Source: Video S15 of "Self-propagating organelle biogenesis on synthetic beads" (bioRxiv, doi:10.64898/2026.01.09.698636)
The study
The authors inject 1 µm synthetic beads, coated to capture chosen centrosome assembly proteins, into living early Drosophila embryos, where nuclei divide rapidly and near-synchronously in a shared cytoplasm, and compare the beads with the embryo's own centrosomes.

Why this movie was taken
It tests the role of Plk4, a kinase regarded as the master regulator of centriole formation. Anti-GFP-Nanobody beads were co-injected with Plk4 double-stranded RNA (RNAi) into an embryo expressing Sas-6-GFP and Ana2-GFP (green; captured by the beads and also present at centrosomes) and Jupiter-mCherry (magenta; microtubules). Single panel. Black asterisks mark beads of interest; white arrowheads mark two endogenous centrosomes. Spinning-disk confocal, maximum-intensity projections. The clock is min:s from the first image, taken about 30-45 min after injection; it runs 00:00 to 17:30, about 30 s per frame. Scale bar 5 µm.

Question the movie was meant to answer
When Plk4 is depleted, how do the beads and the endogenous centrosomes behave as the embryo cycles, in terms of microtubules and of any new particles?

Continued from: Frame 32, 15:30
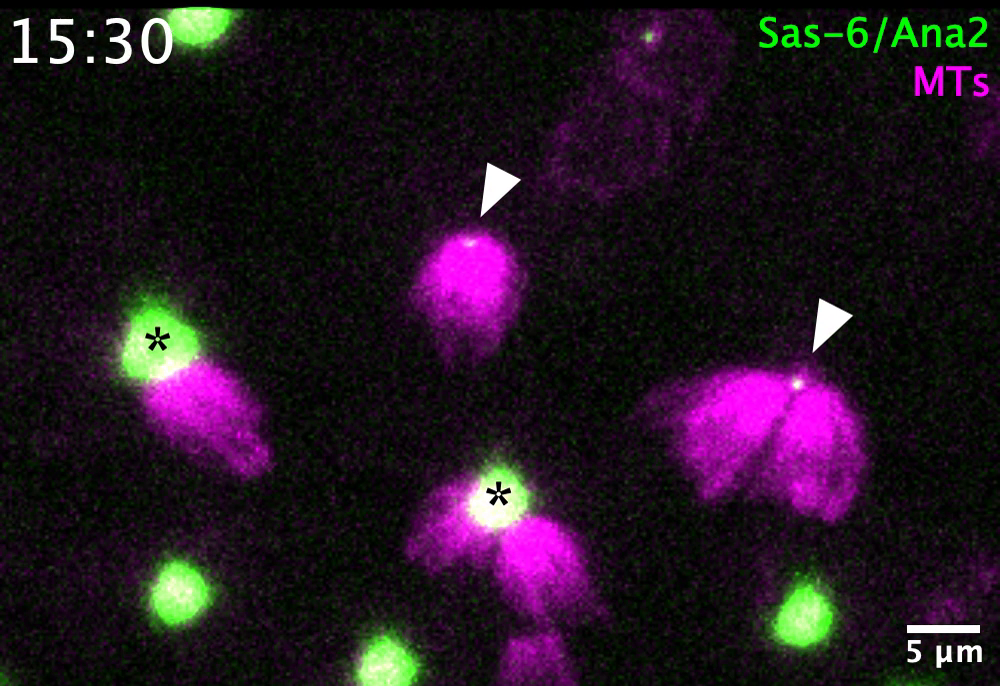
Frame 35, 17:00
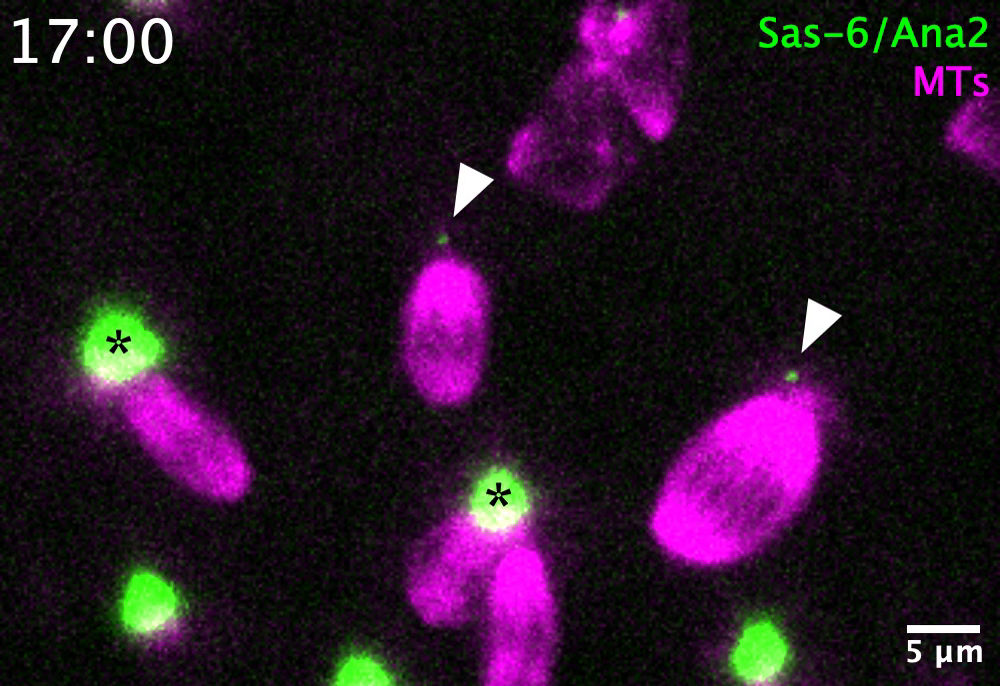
The second mitosis is resolving into bipolar, metaphase-like spindles without any second centrosome. At the lower centrosome, the cleft between the two lobes closes from 16:00, and by 16:30 they form one broad spindle with a closed far end and a dim equator where chromosomes probably sit. By 17:00 it is about 15 µm long and 8-9 µm wide, against roughly 10 by 5-6 µm at the upper centrosome, fitting two nuclei sharing one spindle or one nucleus with extra DNA. Motors and crosslinkers probably zipper the microtubules together and focus the acentrosomal pole.

At 17:00 both single Sas-6/Ana2 dots sit up to about 1 µm beyond their dense poles. Jupiter is displaced in the same direction on the beads, so movement between channels probably contributes and detachment of the centrosomes is not established. The left bead keeps a narrow spindle. Below the right bead, the gapped array meets one lobe at 16:00 and is continuous with it by 16:30, so either a neighbouring array has been captured or that spindle's two halves have joined. The later nuclei near the third dot now gather Jupiter at several peripheral foci, most without a dot.

No centrosome has duplicated, and no bead has visibly released a particle.

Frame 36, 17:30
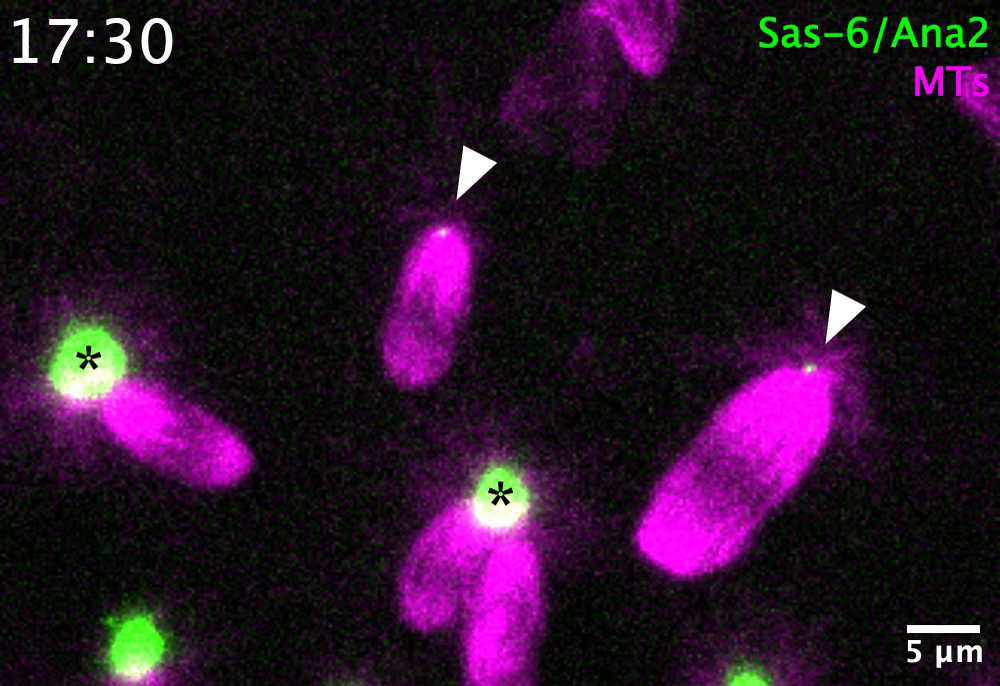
The second mitosis is probably entering anaphase, about 10 min after the first. As mitotic kinase activity falls, sliding motors probably stretch the spindles while astral microtubules regrow. The lower centrosome's spindle lengthens from about 15 to 17 µm while narrowing, and the upper one from roughly 10 to 11 µm. Faint microtubules now spread from the lower centrosome's pole and around both asterisked beads. The left bead's spindle swings round and brightens at both ends, while both lobes stay attached to the right bead, so neither bead has gained a second organiser.

Both Sas-6/Ana2 dots lie against their poles, so neither centrosome has detached.

Each arrowed centrosome still has one dot after two mitotic entries and one completed exit, and no bead has visibly released a Sas-6/Ana2-positive particle. Under Plk4 depletion, these beads still organise microtubules on the cell-cycle schedule, but nothing visibly duplicates. Without a control embryo here, the movie alone cannot show that Plk4 loss prevents particle release.

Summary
In this syncytium, Sas-6/Ana2 beads and endogenous centrosomes organise microtubules under a shared cell-cycle rhythm. Their asters shrink after 00:00, and two adjacent beads separate from about 01:00. By 05:30 these beads form the poles of one bipolar spindle, while each arrowed centrosome builds a one-sided array that closes into a spindle by 06:30 without a Sas-6/Ana2 dot at its far pole. Anaphase-like elongation is followed at 07:30-08:30 by isolated midzones and regrown asters, which thin by about 13:00. Falling, then rising, mitotic kinase activity probably drives this remodelling.

In the second mitosis (14:00-17:30), the beads no longer share a spindle. Each bead and centrosome works alone, and no second dot or bead is seen at the visible far poles. The right bead carries two arrays, while the lower centrosome's two lobes merge into one broad spindle. Motors and crosslinkers probably focus the unoccupied poles. Each arrowed centrosome keeps one dot throughout.

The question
The movie clearly shows the behaviour but only partly tests Plk4's role. Beads still organise asters and spindle poles in time with the cycle (00:00, 05:30, 08:30, 17:30), so this activity tolerates the depletion, as in earlier work where Sas-6/Ana2 particles formed without Plk4 (PMC7328145). No bead visibly releases a Sas-6/Ana2-positive particle. Each endogenous centrosome remains a single dot through two mitotic entries (05:30, 08:30, 14:30, 17:30), whereas in undepleted embryos of the same study spindles have a dot at both poles, centrosomes resolve into two dots in telophase, and many small particles surround the beads. This fits blocked duplication, an internal sign that depletion worked, and a Plk4 requirement for new particles. One caveat is that several Jupiter-rich foci appear around one unmarked bead (10:30-14:00). They carry no detectable Sas-6/Ana2 and fade, but early particles in undepleted embryos can also carry little, so transient, weak particles are not excluded. Those embryos were filmed separately, residual Plk4 is unmeasured, and bead glare or focus could hide faint particles.

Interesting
1. Spindles gain a second pole without a dot or bead (06:30, 17:00). Acentrosomal self-organisation could rescue bipolarity; in parthenogenetic Drosophila ananassae embryos, spindles with one aster segregate chromosomes (PMC9910410). I am fairly sure of the bipolar shape, but not of chromosome segregation here. Test: add a histone marker and inhibit Ncd or dynein.

2. One organiser can hold two arrays: two arrays stay on the right bead, whereas the lower centrosome's lobes, which fill two rounded domains visible by 13:00, merge (16:00-17:00). Failed duplication may leave nuclei without their own organiser, so neighbours share one, as in those parthenogenetic embryos after a one-aster division (PMC9910410), risking fusion and polyploidy. I am moderately sure of sharing, less of two nuclei. Test: track histone and nuclear-envelope markers through both mitoses.

3. Brightly loaded beads differ in microtubule output: the marked beads build spindles, while some neighbours build little (05:30, 14:30). Pericentriolar material recruitment or access to a nucleus may limit output, though focus could contribute. My confidence is low to moderate. Test: image Cnn or Spd-2 in z-stacks, relating each to bead load and distance from nuclei.

